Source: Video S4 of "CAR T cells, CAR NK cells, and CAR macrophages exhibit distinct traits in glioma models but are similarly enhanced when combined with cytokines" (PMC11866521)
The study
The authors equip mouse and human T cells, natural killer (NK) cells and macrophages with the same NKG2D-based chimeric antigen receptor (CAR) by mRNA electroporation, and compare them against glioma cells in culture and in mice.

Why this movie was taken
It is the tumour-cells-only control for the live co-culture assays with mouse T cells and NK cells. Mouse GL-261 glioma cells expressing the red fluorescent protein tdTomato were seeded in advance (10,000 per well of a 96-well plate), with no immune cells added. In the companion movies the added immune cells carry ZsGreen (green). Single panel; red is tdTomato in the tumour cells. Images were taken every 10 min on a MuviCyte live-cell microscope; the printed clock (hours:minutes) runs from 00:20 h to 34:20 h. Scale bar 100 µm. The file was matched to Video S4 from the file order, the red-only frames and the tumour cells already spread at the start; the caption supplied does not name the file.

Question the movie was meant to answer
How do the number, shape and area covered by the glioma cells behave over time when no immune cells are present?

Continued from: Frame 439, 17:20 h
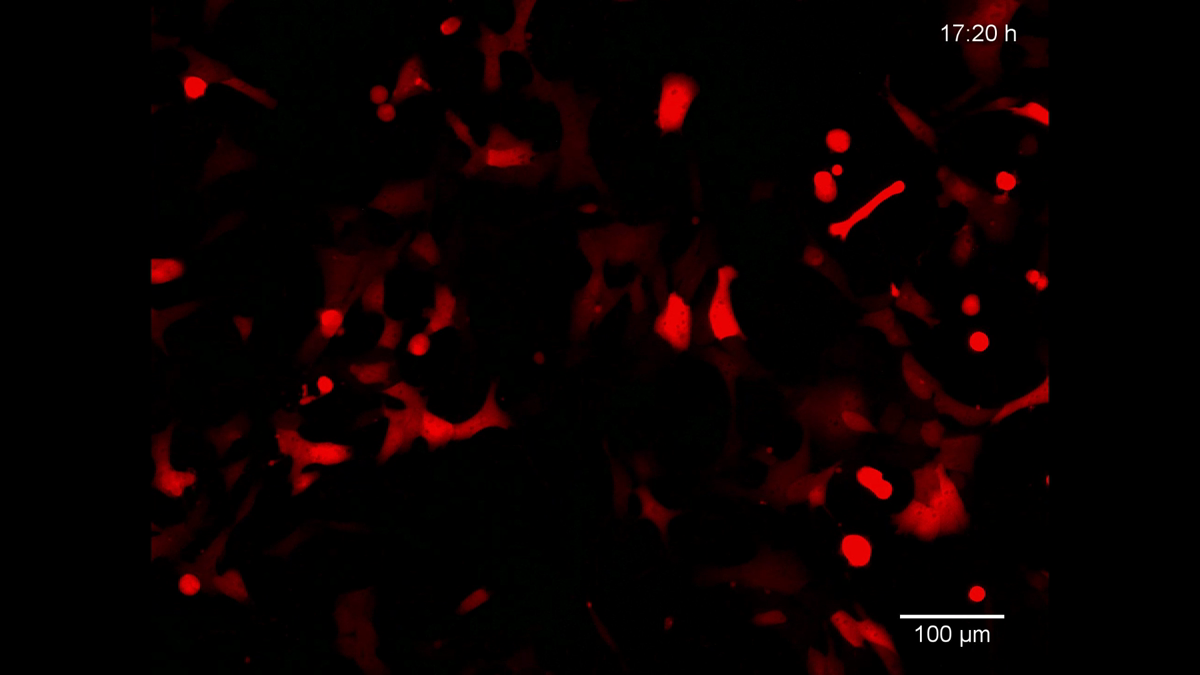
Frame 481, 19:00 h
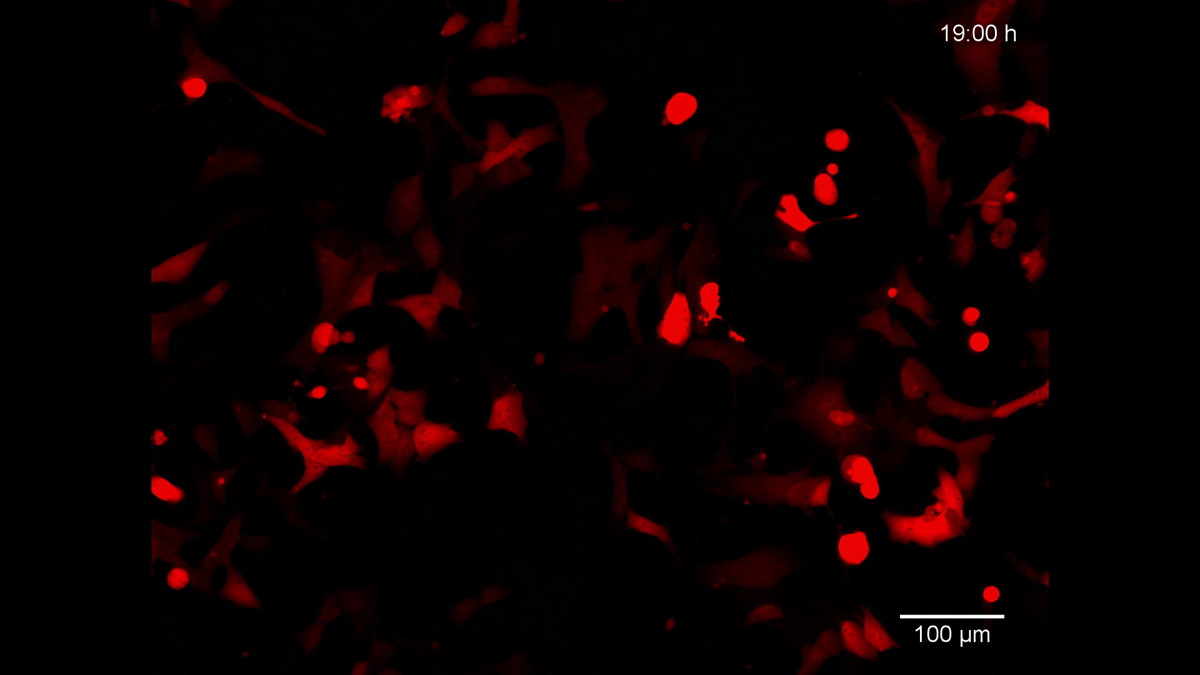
The glioma cells are letting go of the substrate in several places, and a few are breaking into blebs. The right-hand of the two central bright cells released its lower end by 18:10 and pulled into a sphere, leaving beaded retraction fibres. That fits mitotic entry or detachment, and it has not split. The bright cell at top centre rounded only after 18:40.

At upper left, the recent round pair and the angular cell beside it merged into a knobbly clump by 18:40. Similar clumps have respread, so blebbing or apoptosis both remain possible. Below the left colony, the collapsed cell is now small compact bodies drifting about 40 µm apart without respreading, which favours fragmentation.

Recovery continues: the round colony cell had respread by 18:10. The rod-shaped cell widened at its lower end and crawled leftward, thinning its tail. The broad cell above the scale bar has become ragged and enclosed round bodies, perhaps blebs or vacuoles. The suspect cells largely keep their tdTomato, so lysis remains unproven.

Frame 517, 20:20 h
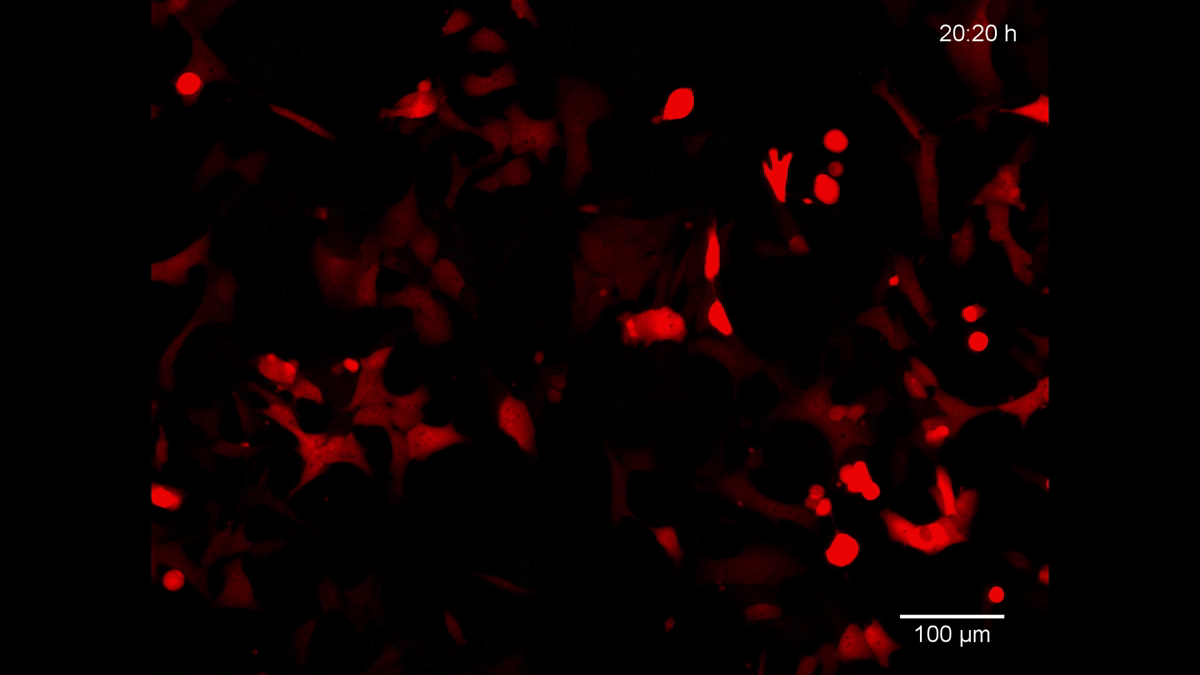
The glioma cells are in another wave of division, and the central sphere of 19:00 proves to have been mitotic. It pinched into two bodies by 19:20, and its daughters were spindles by 20:20. They spread in opposite directions, the lower toward the stub its mother left, so retained adhesions and retraction fibres probably guided respreading.

Above the scale bar, a bright cell beside the broad one rounded and became a pair by 19:50, and the rounded end of a dim elongated cell had done so by 20:10; both are probably divisions.

At upper left, the knobbly clump has flattened into an angular cell, favouring reversible blebbing over apoptosis. The ragged broad cell has largely lost its enclosed bodies, and an elongated cell now stands out at its upper edge, so overlapping cells may explain the raggedness.

The former rod-shaped cell left its tail behind as a fragment and extended finger-like protrusions. The old two-lobed cell remains compact after more than 8 h but keeps its tdTomato; I see no clear lysis.

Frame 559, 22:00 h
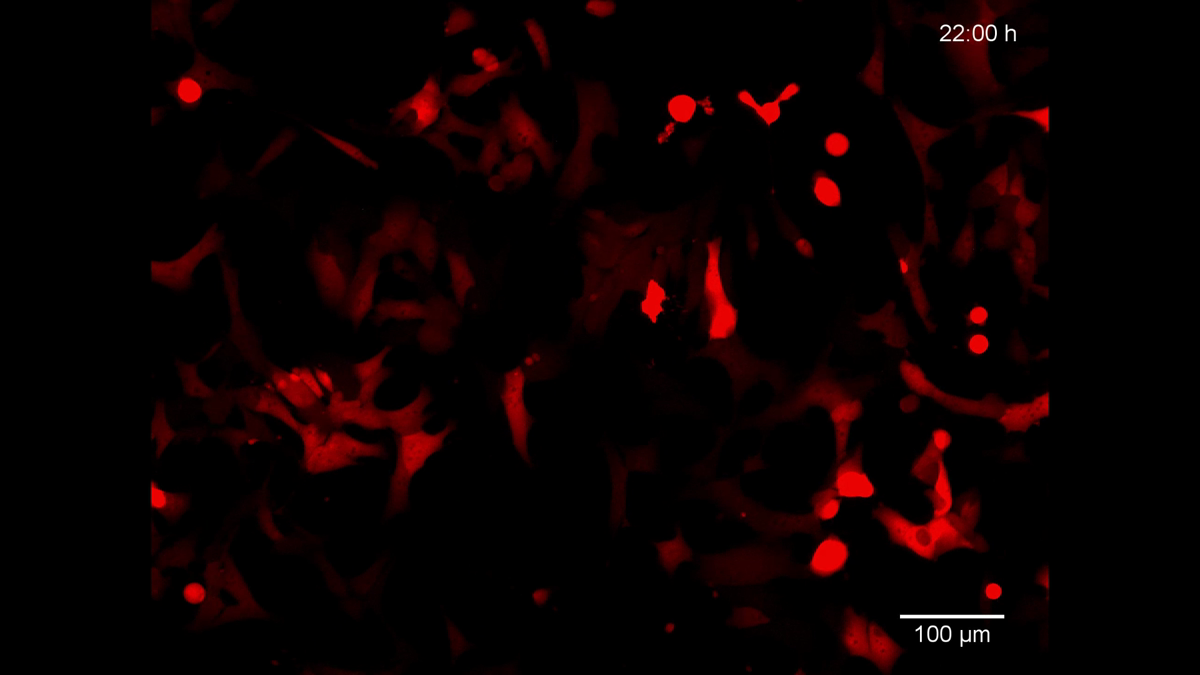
A bright central cell rounds as for mitosis, then turns jagged, so its fate is uncertain. The broad polygon left of the central spindles held its shape until about 20:50, then drew in steadily. By 21:40-21:50 it was a smooth sphere about 25 µm across with fine retraction fibres, the usual form of mitotic entry. By 22:00 its outline was jagged, with faint specks around it. Cortical blebbing around cytokinesis would fit, and early apoptosis is possible, but it still holds bright tdTomato and earlier knobbly cells recovered.

The two central daughters, which I described as separated, had a thin link that widened until they formed one continuous body by 21:10. Cytokinesis may have regressed, leaving a binucleate cell, or the cells may simply overlap.

The finger-bearing cell advanced roughly 65 µm, drawing its contact with the dim neighbour out into a long, very thin strand that is still unbroken at 22:00, and ended with two splayed arms. The bright top-centre cell elongated, then rounded after 21:20, shedding beaded retraction fibres at both ends: mitotic entry or detachment. In the left colony, the compact cells have respread as finger-like processes, recovering their adhesion.

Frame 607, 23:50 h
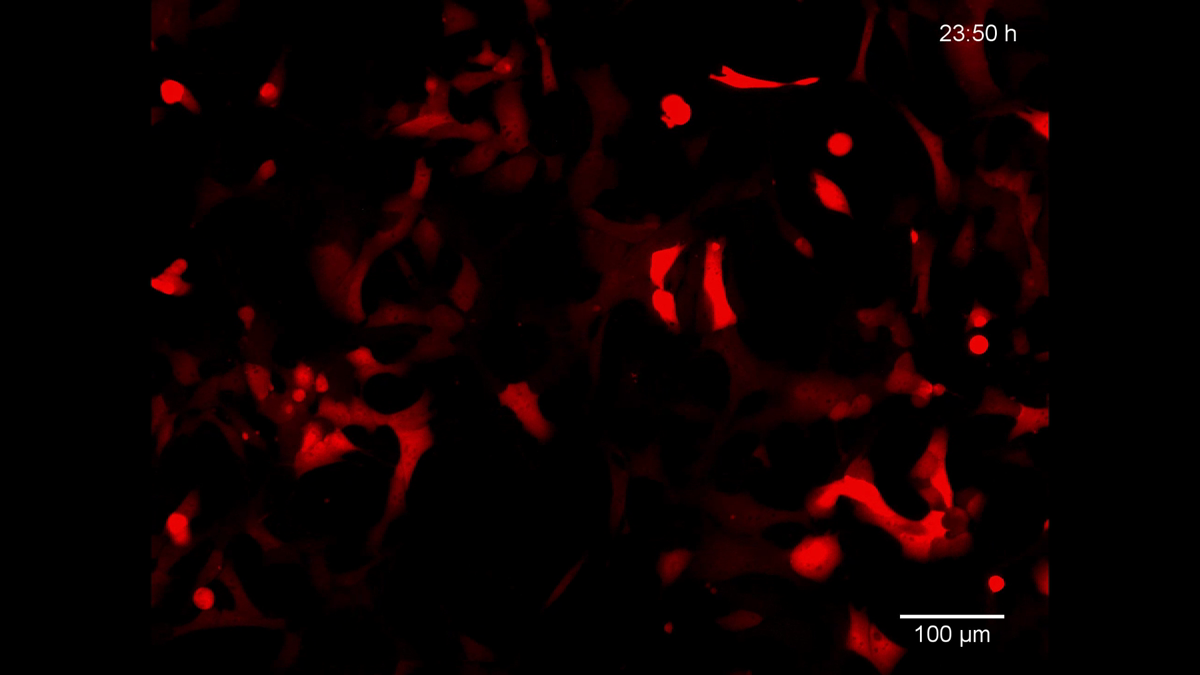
The glioma cells are dividing again, and the jagged central cell proves alive. It smoothed into a bean by 22:20, spread into a crescent by 22:50, then narrowed at its middle into two angular bodies, barely touching by 23:30. Coming after a smooth spherical stage, this was most likely a blebbing mitosis rather than apoptosis, with daughters respreading in opposite directions before their bridge thinned.

The top-centre sphere was also probably mitotic, becoming two adjoining round bodies by 22:20. These drew together into a compact lobed clump that has not respread, so cytokinesis may have failed, or the daughters may be piled up. A dim spindle at upper left rounded by 22:10 and was a pair at 23:00, a clearer division. A left-edge cell rounded by 22:30, became lobed and is respreading, another probable one.

The two-armed cell straightened into a strap about 105 µm long, stretched between its ends. Above the scale bar, the bright polygon extended until it met or overlapped the broad cell. The left colony's finger-like processes retracted into small round bodies by 23:30, so its recovery was incomplete, and blebbing or fragmentation remains possible.

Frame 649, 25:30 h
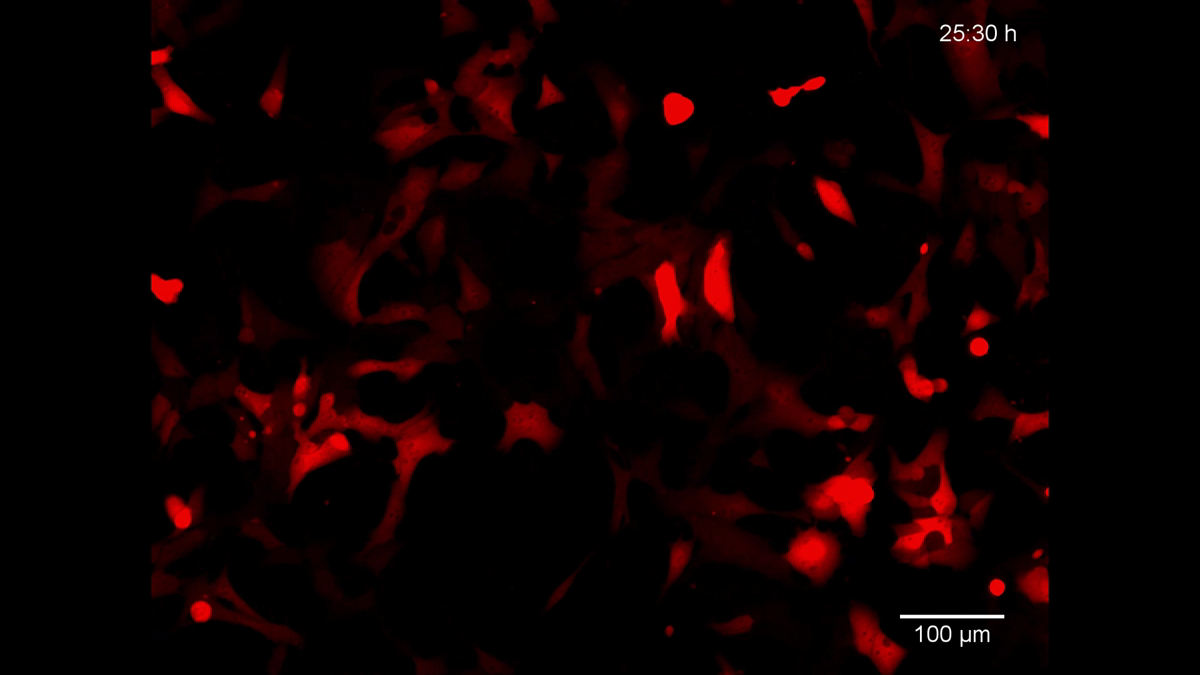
One glioma cell has now probably lysed, the first clear candidate for spontaneous death here. The round cell above the bright upper-right spindle had been spherical for about 12 h. It budded a bleb at 24:20-24:30 and swelled, its area rising about 25% by 24:50 while its total tdTomato held steady. Then, between 24:50 and 25:00, it lost roughly three quarters of its signal, leaving a ragged, dim ghost that kept fading. Swelling followed by sudden loss fits a membrane that ruptured and let tdTomato escape; the spindle beside it kept its sharpness, so defocus is unlikely.

Elsewhere, overstretched cells released. The long bright cell above the scale bar broke from the broad cell by 25:00 and recoiled into a lobed clump. The strap lost its left hold after 25:20 and shortened from about 105 to 55 µm.

The two central "daughters" formed one continuous spindle by 24:20, so my completed-division reading was premature: cytokinesis regressed, or one cell merely narrowed. The top-centre clump has likewise drawn into one smooth body, favouring failed cytokinesis or retracted blebs. Rounded cells at upper left have respread into spindles. Near the left colony, a small dim cell became a pair by 24:20 and is flattening, probably a division.

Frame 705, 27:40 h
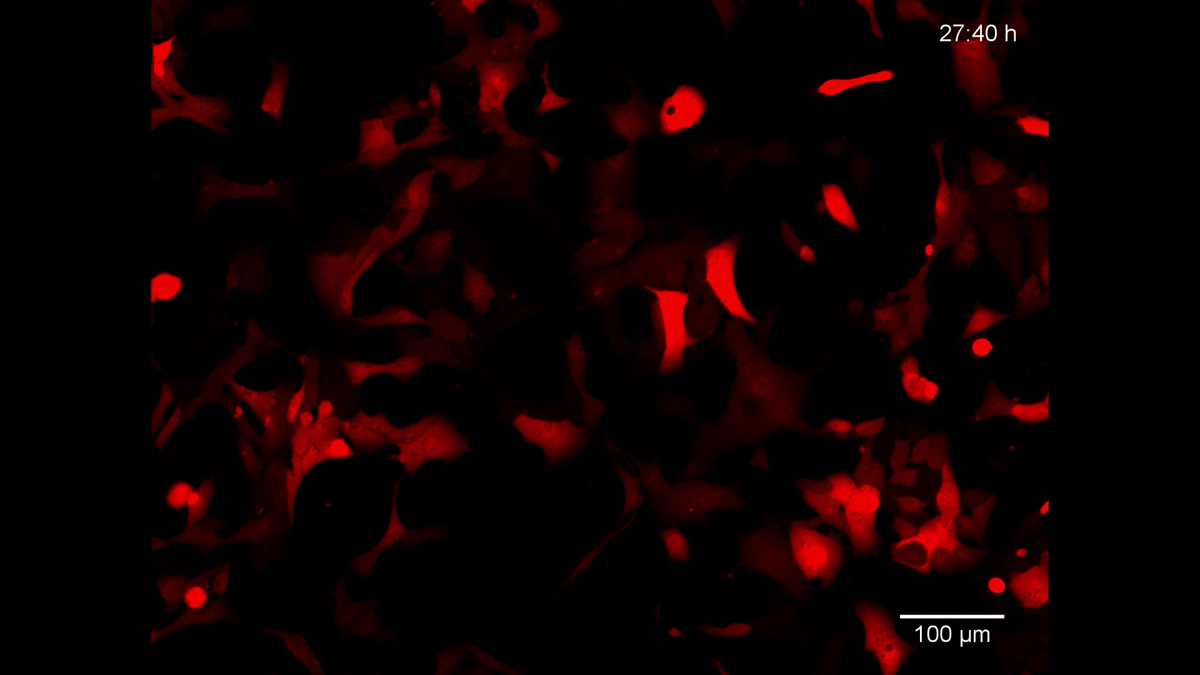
The glioma cells are mostly reattaching and repolarising, with little visible division. The former strap retracted its rear into a compact body by 25:50, then extended from the opposite end, becoming a rod about 70 µm long by 27:40, its tip advanced by a similar distance. Losing its left hold probably freed it to crawl the other way.

The top-centre body blebbed again until about 26:50, then began flattening as one cell around a dark, vacuole-like spot. That supports a living, undivided cell, possibly binucleate after failed cytokinesis. In the dim colony to its left, one cell rounded by 26:20 and was two-lobed at 26:50, then became a lobed heap on its neighbours, probably a division.

The left central spindle fanned out at its upper end between two anchored corners, its edges curving inward under probable actomyosin tension. It stays one continuous body, further weakening completed division.

The broad cell above the scale bar has thinned or withdrawn, making several small dim cells distinct, and now rims a dark oval, perhaps a vacuole or overlapped neighbour. The presumed lysed cell has not recovered its tdTomato, strengthening that reading. Large gaps remain open, so coverage has not reached confluence.

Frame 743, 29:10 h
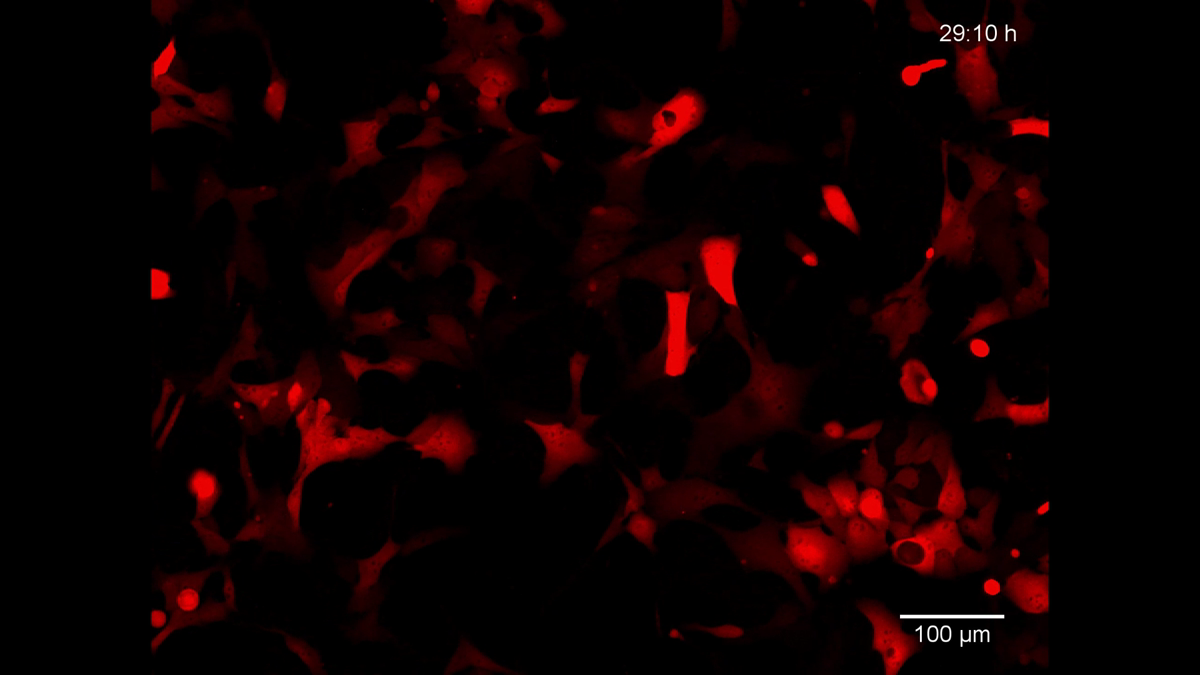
The glioma cells are mainly turning over adhesions, with crawling and respreading more evident than division. The upper-right rod shows a two-step migration cycle: its tip advanced steadily, about 50 µm in all, while its rear lagged until about 28:10, then let go, balled up and was pulled along behind. Rear adhesion release with actomyosin contraction would explain the shortening, from about 70 to 45 µm.

The top-centre cell has put out a process since about 28:50, strengthening the case that it is alive and repolarising, although its vacuole-like spot has grown. The left central spindle lost its upper lateral anchor by 28:10 and became a narrow strap, while its neighbour drew in its lower tail.

In the left colony, the small round bodies have largely merged into a broad, spread cell, so blebbing or retraction now fits better than my earlier fragmentation alternative. Above the scale bar, a compact lobed cell has opened into a ring, perhaps around a vacuole or an engulfed neighbour. I see no new clear lysis, and large gaps persist.

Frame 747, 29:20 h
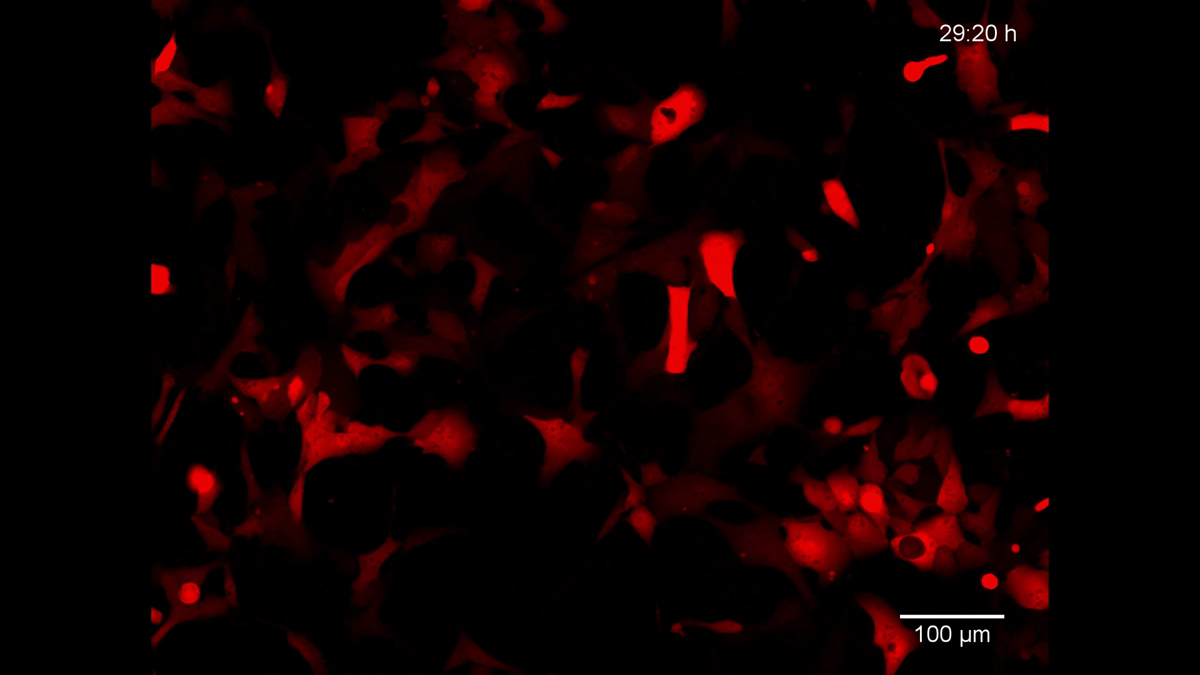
The glioma cells change little over these 10 min, as expected when most adhesions hold and crawling advances only a few micrometres. The clearest event is in the top-centre cell, which withdrew the process it had extended since about 28:50, leaving only a short, blunt corner. The process probably adhered weakly and was pulled back by actomyosin, so I spoke too soon in calling this cell repolarising. Its dark, vacuole-like spot also went from round to irregular and lobed, suggesting a deformable compartment or gap rather than a rigid inclusion. The cell keeps its bright tdTomato, so its membrane is probably intact.

The upper-right rod has paused with its rear still balled, and the central strap and its neighbour hold their shapes. The ring-shaped cell above the scale bar still surrounds its dark oval, so that arrangement is stable for now. I see no new division or lysis, and the open gaps are unchanged.

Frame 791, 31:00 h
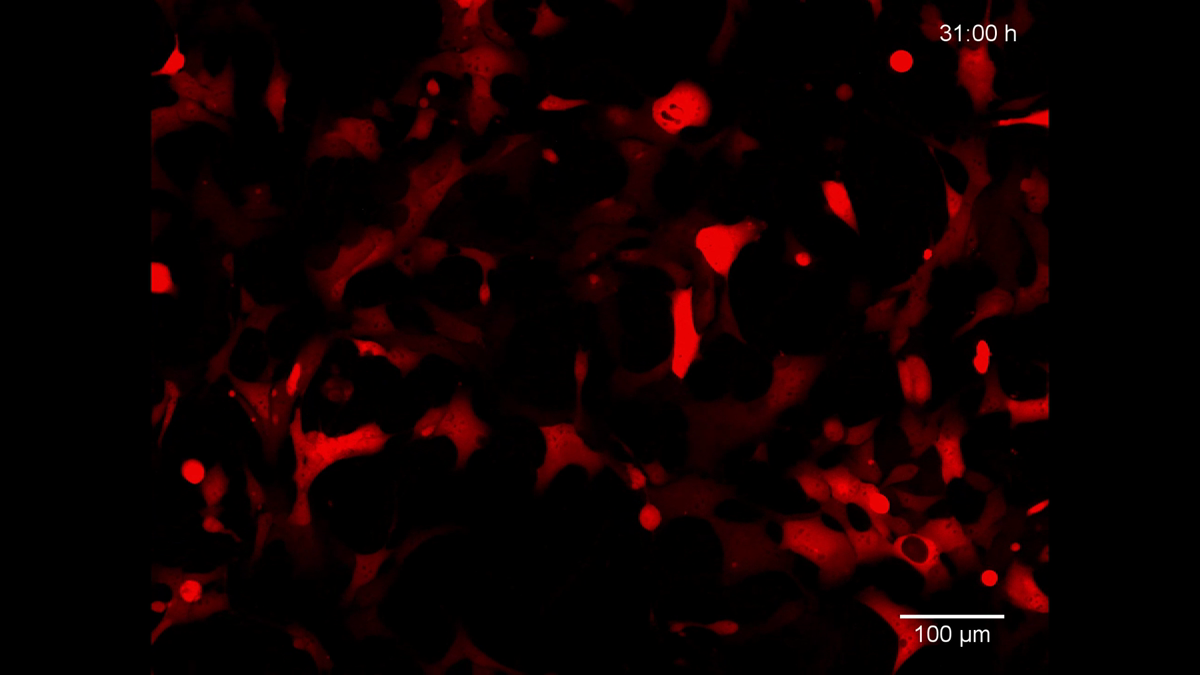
Several glioma cells are letting go and rounding up, while others extend or flatten. The upper-right rod reeled in its remaining process and became a smooth sphere about 22 µm across by 30:30. This changes the 29:20 pause into rear-to-tip withdrawal, either mitotic entry or detachment; it has not split yet. In the left colony, a dim flat cell pulled in from 29:40 and was a sphere by 30:30, opening a hole about 80 µm wide around itself; by 31:00 it looks lobed, so it may be dividing. In mid-field below the central strap, a small angular cell pulled into a tethered ball by 30:10, and cells at the left edge have rounded too.

The compact round cell near the right edge elongated by 29:50 and is lobed at 31:00, possibly dividing. The ring-shaped cell below it took its bright bump into its outline and closed its hole to a slit, so a gap between folded lobes or paired daughters fits better than a vacuole. In contrast, the broad cell above the scale bar keeps its dark oval.

The top-centre cell flattened into a wider disc as its dark spot broke into smaller ones, while retaining tdTomato. The central gaps remain open.

